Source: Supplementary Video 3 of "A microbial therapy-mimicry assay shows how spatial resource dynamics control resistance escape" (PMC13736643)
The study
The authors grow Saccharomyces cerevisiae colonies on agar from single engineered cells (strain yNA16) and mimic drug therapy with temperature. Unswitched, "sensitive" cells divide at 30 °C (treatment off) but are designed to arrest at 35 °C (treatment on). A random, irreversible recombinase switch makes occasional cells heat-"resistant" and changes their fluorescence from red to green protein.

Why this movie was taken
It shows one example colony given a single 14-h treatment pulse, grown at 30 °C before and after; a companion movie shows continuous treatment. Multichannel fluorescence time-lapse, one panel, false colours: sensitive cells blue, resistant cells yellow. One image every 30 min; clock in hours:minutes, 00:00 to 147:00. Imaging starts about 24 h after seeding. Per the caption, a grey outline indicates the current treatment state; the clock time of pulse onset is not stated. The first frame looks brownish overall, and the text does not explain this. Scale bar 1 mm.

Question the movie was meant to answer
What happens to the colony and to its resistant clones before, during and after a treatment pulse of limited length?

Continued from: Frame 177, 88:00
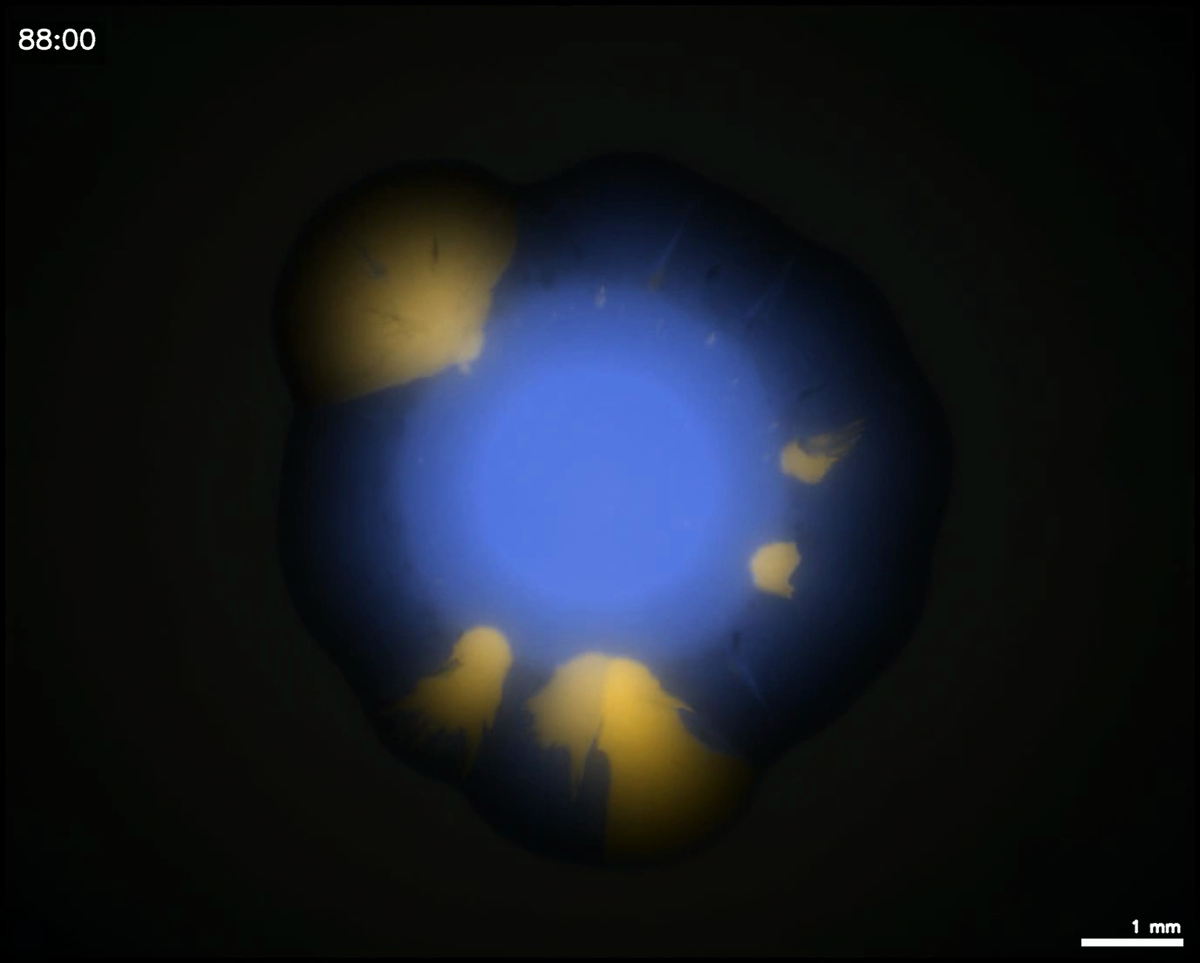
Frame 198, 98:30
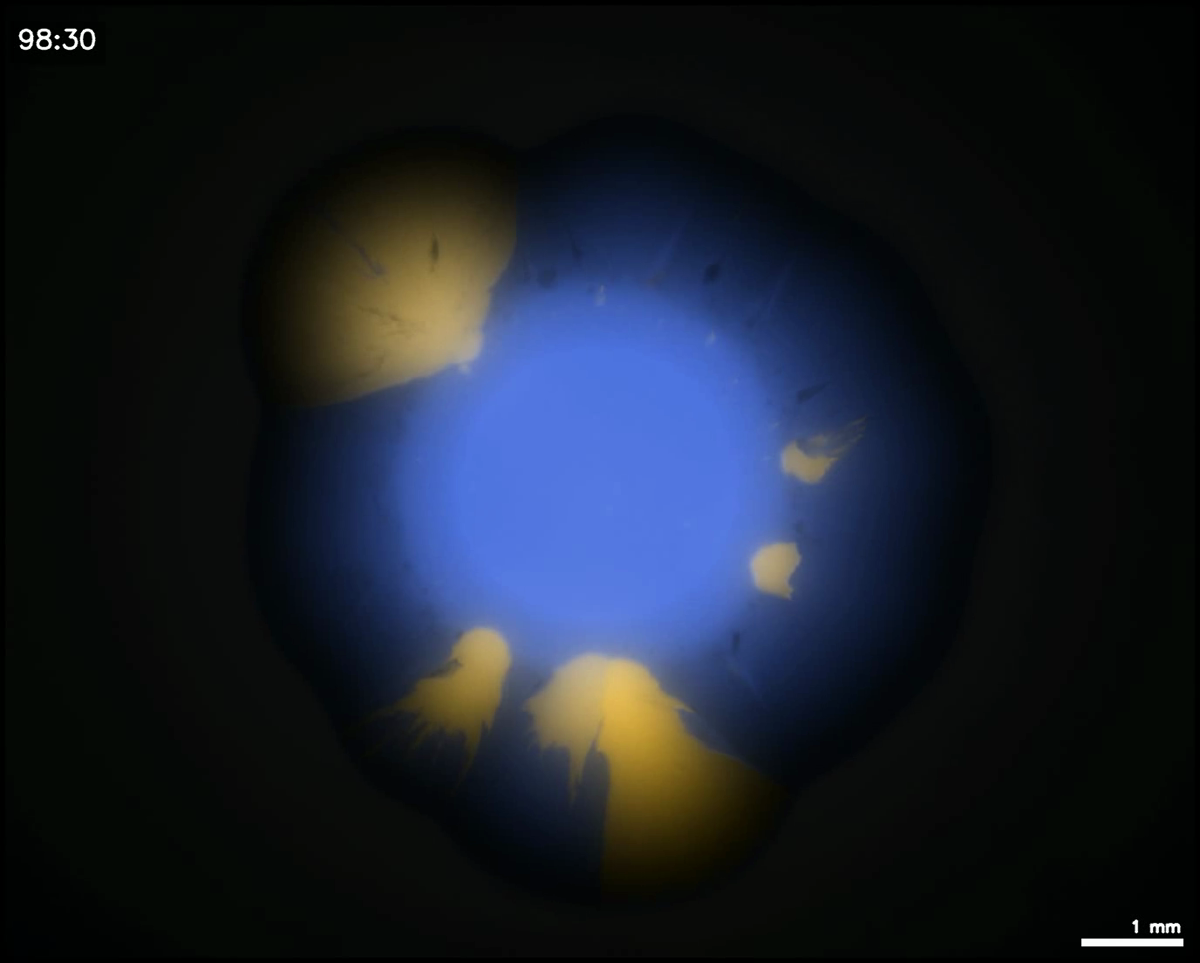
Sensitive and resistant cells now expand as near-equals, so the pattern left by the pulse is essentially locked in. Sensitive regrowth advances roughly 27-41 µm per hour depending on the side of the colony, and the leading lobe about 33, so local conditions seem to matter more than the switch. The lobe reaches about 2.7 mm across and the bright pair member widens its frontage, while their existing borders stay put: new territory comes only from growth at the edge.

The bright clone near the pair keeps its place only as threads. Its broad body stops advancing, but at least two faint, narrow streaks lengthen with the front, so a few resistant cells probably still divide at the edge between sensitive neighbours. Dark gaps also appear in this clone and the flank clone, perhaps from sensitive overgrowth or local surface changes. Sensitive reporter keeps building up in the regrown rim, consistent with thickening and protein maturation.

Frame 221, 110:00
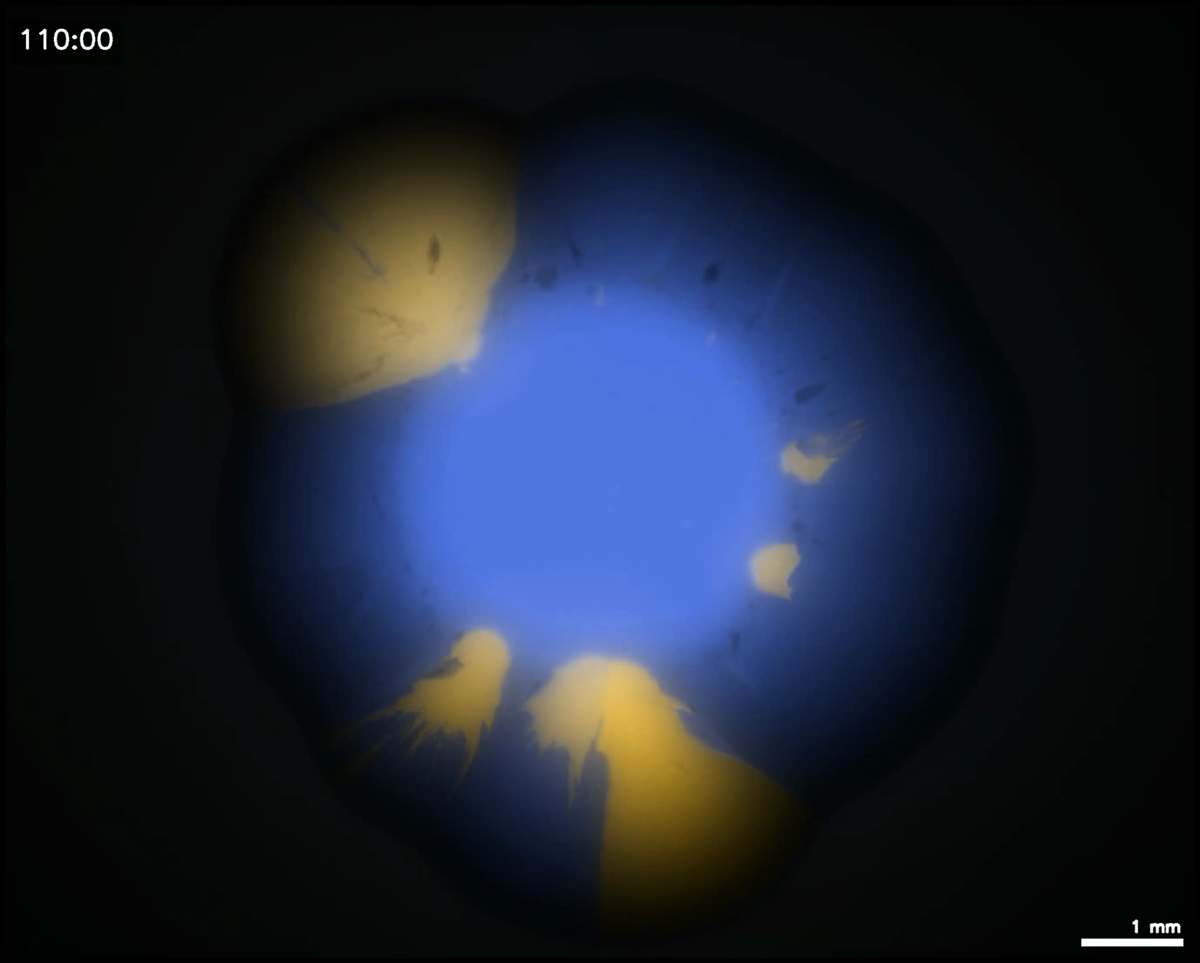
Sensitive and resistant fronts keep extending the pattern set after the pulse, with neither clearly overtaking the other. Sensitive regrowth advances about 24-34 µm per hour and the leading lobe's tip about 20-25, both slower than before, as expected if nutrients or moisture are running low for everyone. The lobe reaches about 3.0 mm and the bright pair member fans wider, while existing borders and the buried clones stay fixed.

The threads of the clone near the pair become easier to see and keep pace with the front, so some of its cells very probably still ride the edge as thin lineages between sensitive neighbours. Their growing brightness behind the front is probably delayed reporter build-up.

The lobe shows the reverse, with a lengthening radial streak of sensitive reporter. Because switching is irreversible, this is more likely a few enclosed sensitive cells carried outward than reversion.

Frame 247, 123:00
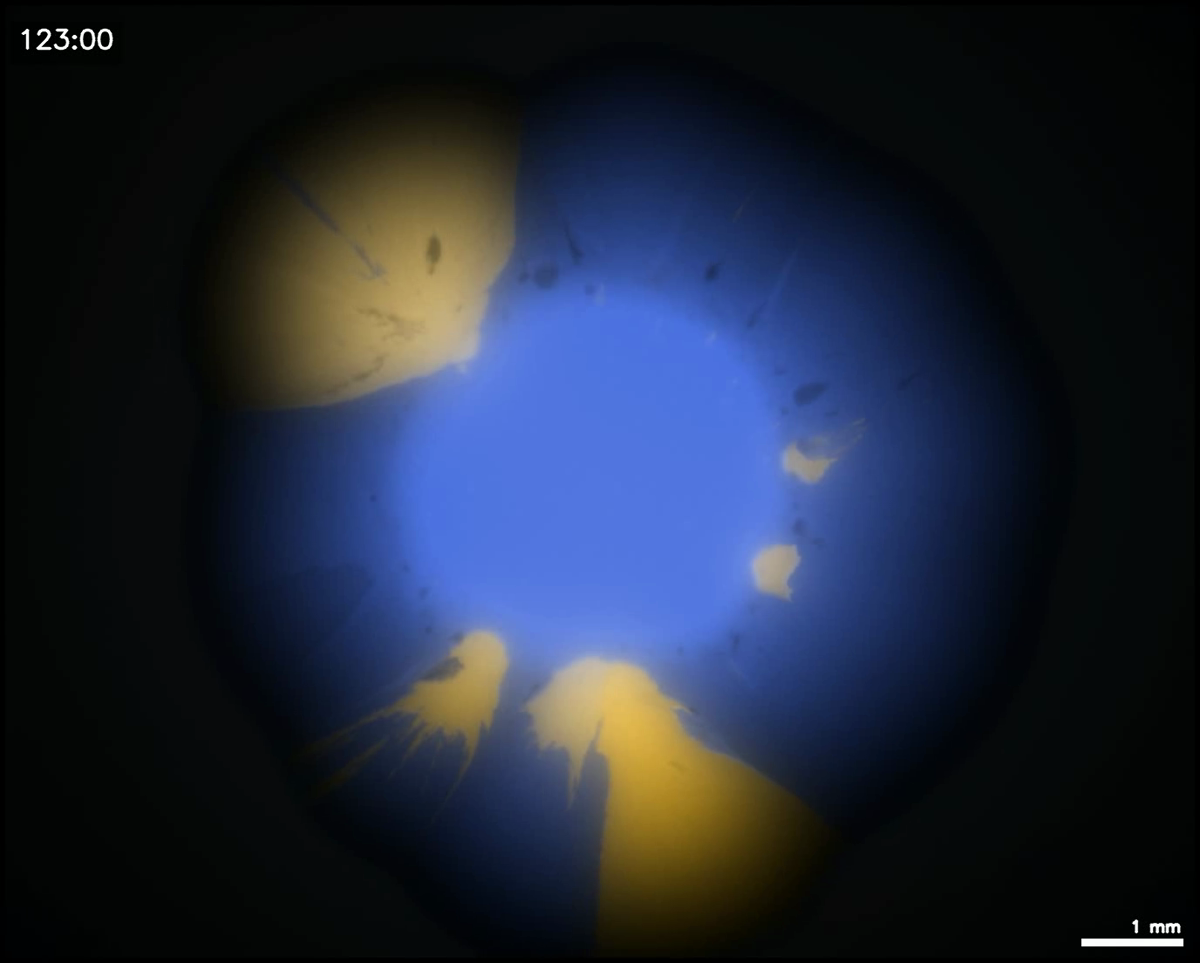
The colony keeps growing at about the pace of the last interval, with no clear further slowing. Sensitive regrowth advances roughly 22-32 µm per hour, fastest on the flank-clone side, and the leading lobe about 27. Both genotypes remain well below their speed soon after regrowth, and a decline shared by both points to shrinking nutrients or drying agar rather than to the switch. The bright pair member still fans outward, but its tip is now leaving the field, so its speed is less certain.

The lobe reaches about 3.2 mm. Established borders and buried clones hold still, while sensitive reporter keeps building up in the regrown rim.

The threads of the clone near the pair lengthen in step with the front, which strengthens the view that a few resistant cells still ride it. The enclosed sensitive streak in the lobe also extends outward as one narrow lineage, as expected of carried cells; part of the apparent gain is probably reporter becoming visible in ground already colonised.

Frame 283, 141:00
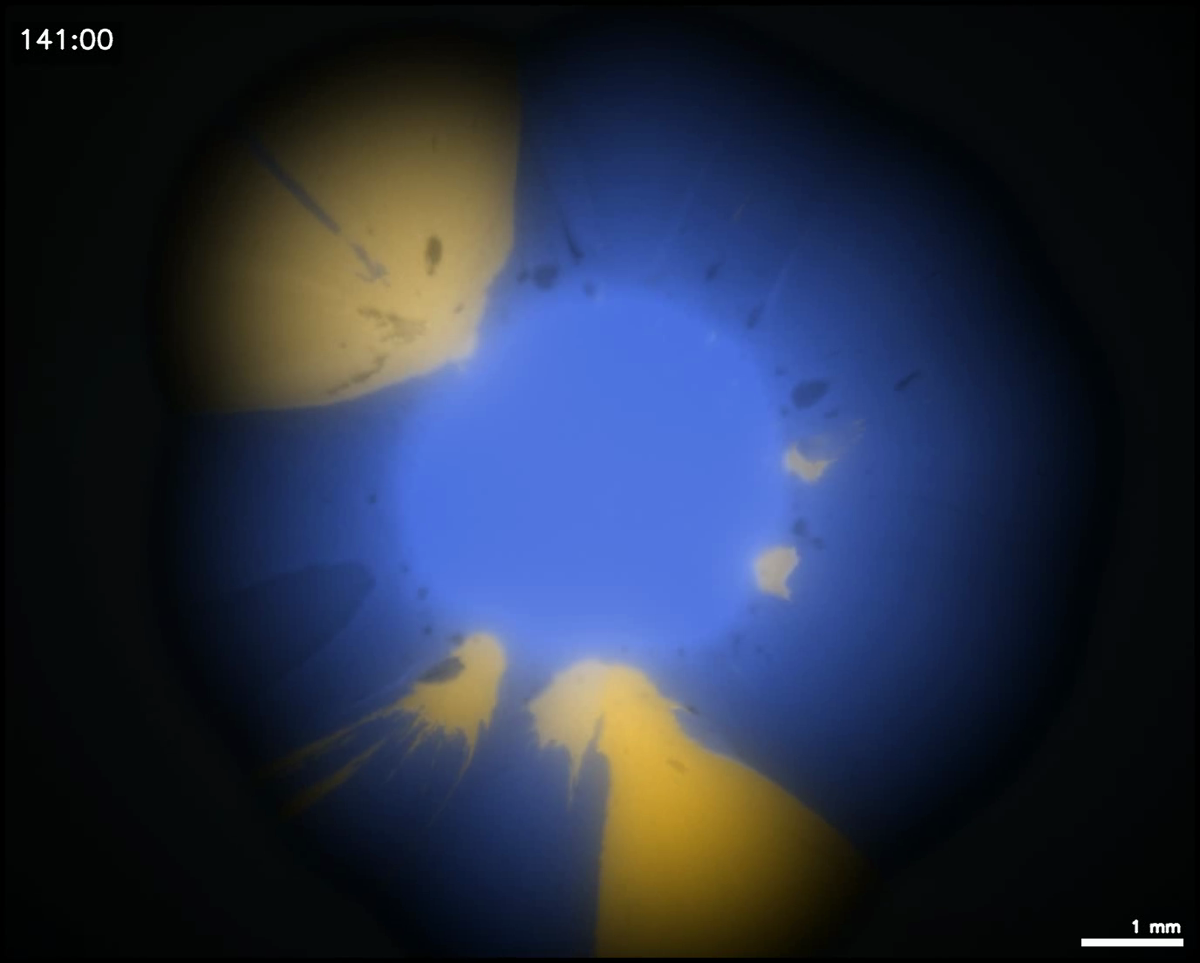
The colony is still growing at its edge, slightly more slowly: sensitive regrowth advances about 20-28 µm per hour, fastest on the flank-clone side, and the leading lobe about 20. Resistance gives no speed advantage, and the side-to-side differences are larger than any difference between genotypes. The post-pulse layout is preserved, with the lobe now about 3.6 mm across and the bright pair member's free border continuing outward.

The threads of the clone near the pair lengthen by roughly 0.4 mm, again matching the front, so a few resistant cells very probably still ride it. The buried clones do not expand. The flank clone's outer streaks grow fainter against the rising sensitive signal, perhaps because sensitive cells are covering them.

A fan-like patch within the sensitive rim, faint before, now stands out because its surroundings gain sensitive reporter while it lags. Its defined border and apex just outside the old edge suggest one regrowing lineage with reduced reporter, though a thinner layer of cells is possible. It lacks resistant reporter, so nothing marks it as switched.

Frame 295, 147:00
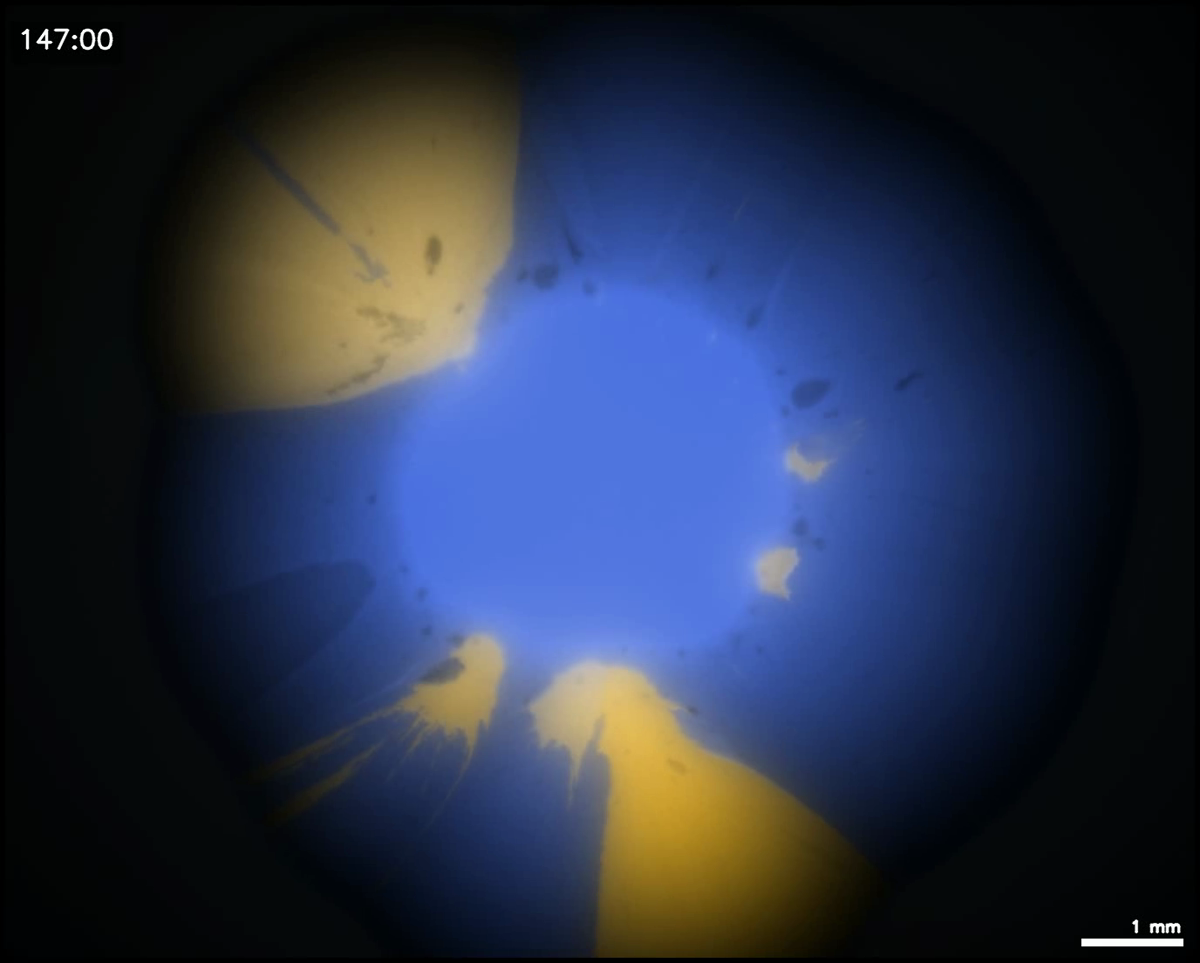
Sensitive and resistant cells still share one slow, growing front, so the movie ends with the post-pulse layout intact. Both genotypes advance about 20-30 µm per hour, with no clear further slowing. The faint threads near the pair gain about 0.15 mm, in step with the edge, while the buried clones and old borders stay fixed. The fan-like patch still lacks resistant reporter.

In this colony, a limited pulse gave resistant clones a window rather than a takeover. Sensitive cells were stalled through the later part of the pulse and for about 18-19 h after it, then took several more hours to regain speed, and only clones already at or near the rim could use that gap. The lobe and the bright pair member won lasting sectors and one clone kept a few threads at the front; most others were enclosed once sensitive cells regrew and reclaimed most of the edge. Enclosure is not elimination, since the buried clones persist. A second pulse would probably favour the sectors and threads holding the front, but this movie does not test that.

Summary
The colony grows by outward expansion near its rim, so a cell's future depends on genotype and position. Sensitive cells advanced at 60-70 µm per hour until treatment began at 18:00. The front slowed gradually and was almost still by 28:00. The pulse ended by 33:00, yet the sensitive front stayed stalled until about 51:00-52:00, then took until roughly 60:00 to reach 30 µm per hour. Resistant foci became visible from about 20:30-22:00. Those near the rim grew and, from about 39:00, pushed into open agar at up to 45 µm per hour, while interior specks stayed tiny, probably from crowding and poor nutrition. Regrowth was patchy, leaving a scalloped edge. By 66:00 both genotypes advanced at similar speeds, so clones that had lost the edge were enclosed and those holding it kept their sectors. Both fronts later slowed to 20-30 µm per hour. The paper's untreated colony also slows, from about 65 to 40 µm per hour over 86 h, so ageing of colony and agar probably contributes. At 147:00, two large resistant sectors, thin resistant threads and buried clones remained within a mostly sensitive colony.

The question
This movie answers the question clearly for this colony, but only partly in general. Before the pulse no resistant clone could be distinguished, although high background could hide small ones. During it, sensitive growth nearly stopped and small resistant foci appeared. Most resistant escape came after heat removal, while the sensitive front was stalled or only creeping (41:00, 54:30). Sensitive regrowth then reclaimed most of the edge and enclosed several clones, but the lobe and bright pair member kept lasting sectors (98:30, 147:00). Enclosed clones persisted. The companion movies frame this: under continuous heat the sensitive edge stays still to at least 73:00 and resistant clones come to occupy almost the whole perimeter, whereas the untreated colony shows no large resistant sector in 86 h. These are single colonies, so they cannot show how often each outcome happens, and no second pulse tests the sectors.

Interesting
First, sensitive regrowth lagged heat removal by 18-19 h, began in scallops and gained speed over several hours. A few survivors, or uneven recovery from arrest, could explain this. In other temperature-sensitive yeast, long arrest lowers growth capacity and leaves only part of the cells able to form colonies, to a degree that depends on the mutant (PMC10130656), so both are plausible. The delay is clear; its cause is not. Viability plating of rim cells and single-cell imaging after heat removal would separate them.

Second, resistant clones differ in their reporters. The lobe stays dimmer than the bright pair member at matched distances from the centre, and keeps a weak sensitive-channel signal out toward its rim that the bright member almost lacks (88:00-141:00). Layer thickness alone should not change the ratio of two channels, and the continuously heated colony also holds clones of distinct reporter balance, so an inherited difference, perhaps an unswitched second reporter copy, is plausible. The dim pair member's gap to its partner narrows with time on the same ground, so age or thickness, or a display that compresses bright signals, also contributes. Flow cytometry and sequencing of sampled patches, plus confocal thickness measurements, would test this.

Third, the clone near the pair lost its broad frontage to sensitive regrowth, yet its faint threads tracked the front from about 88:00 to 147:00. A few resistant cells very probably still ride the edge and could seed regrowth under another pulse. A second pulse, or sampling cells at the thread tips, would test this.

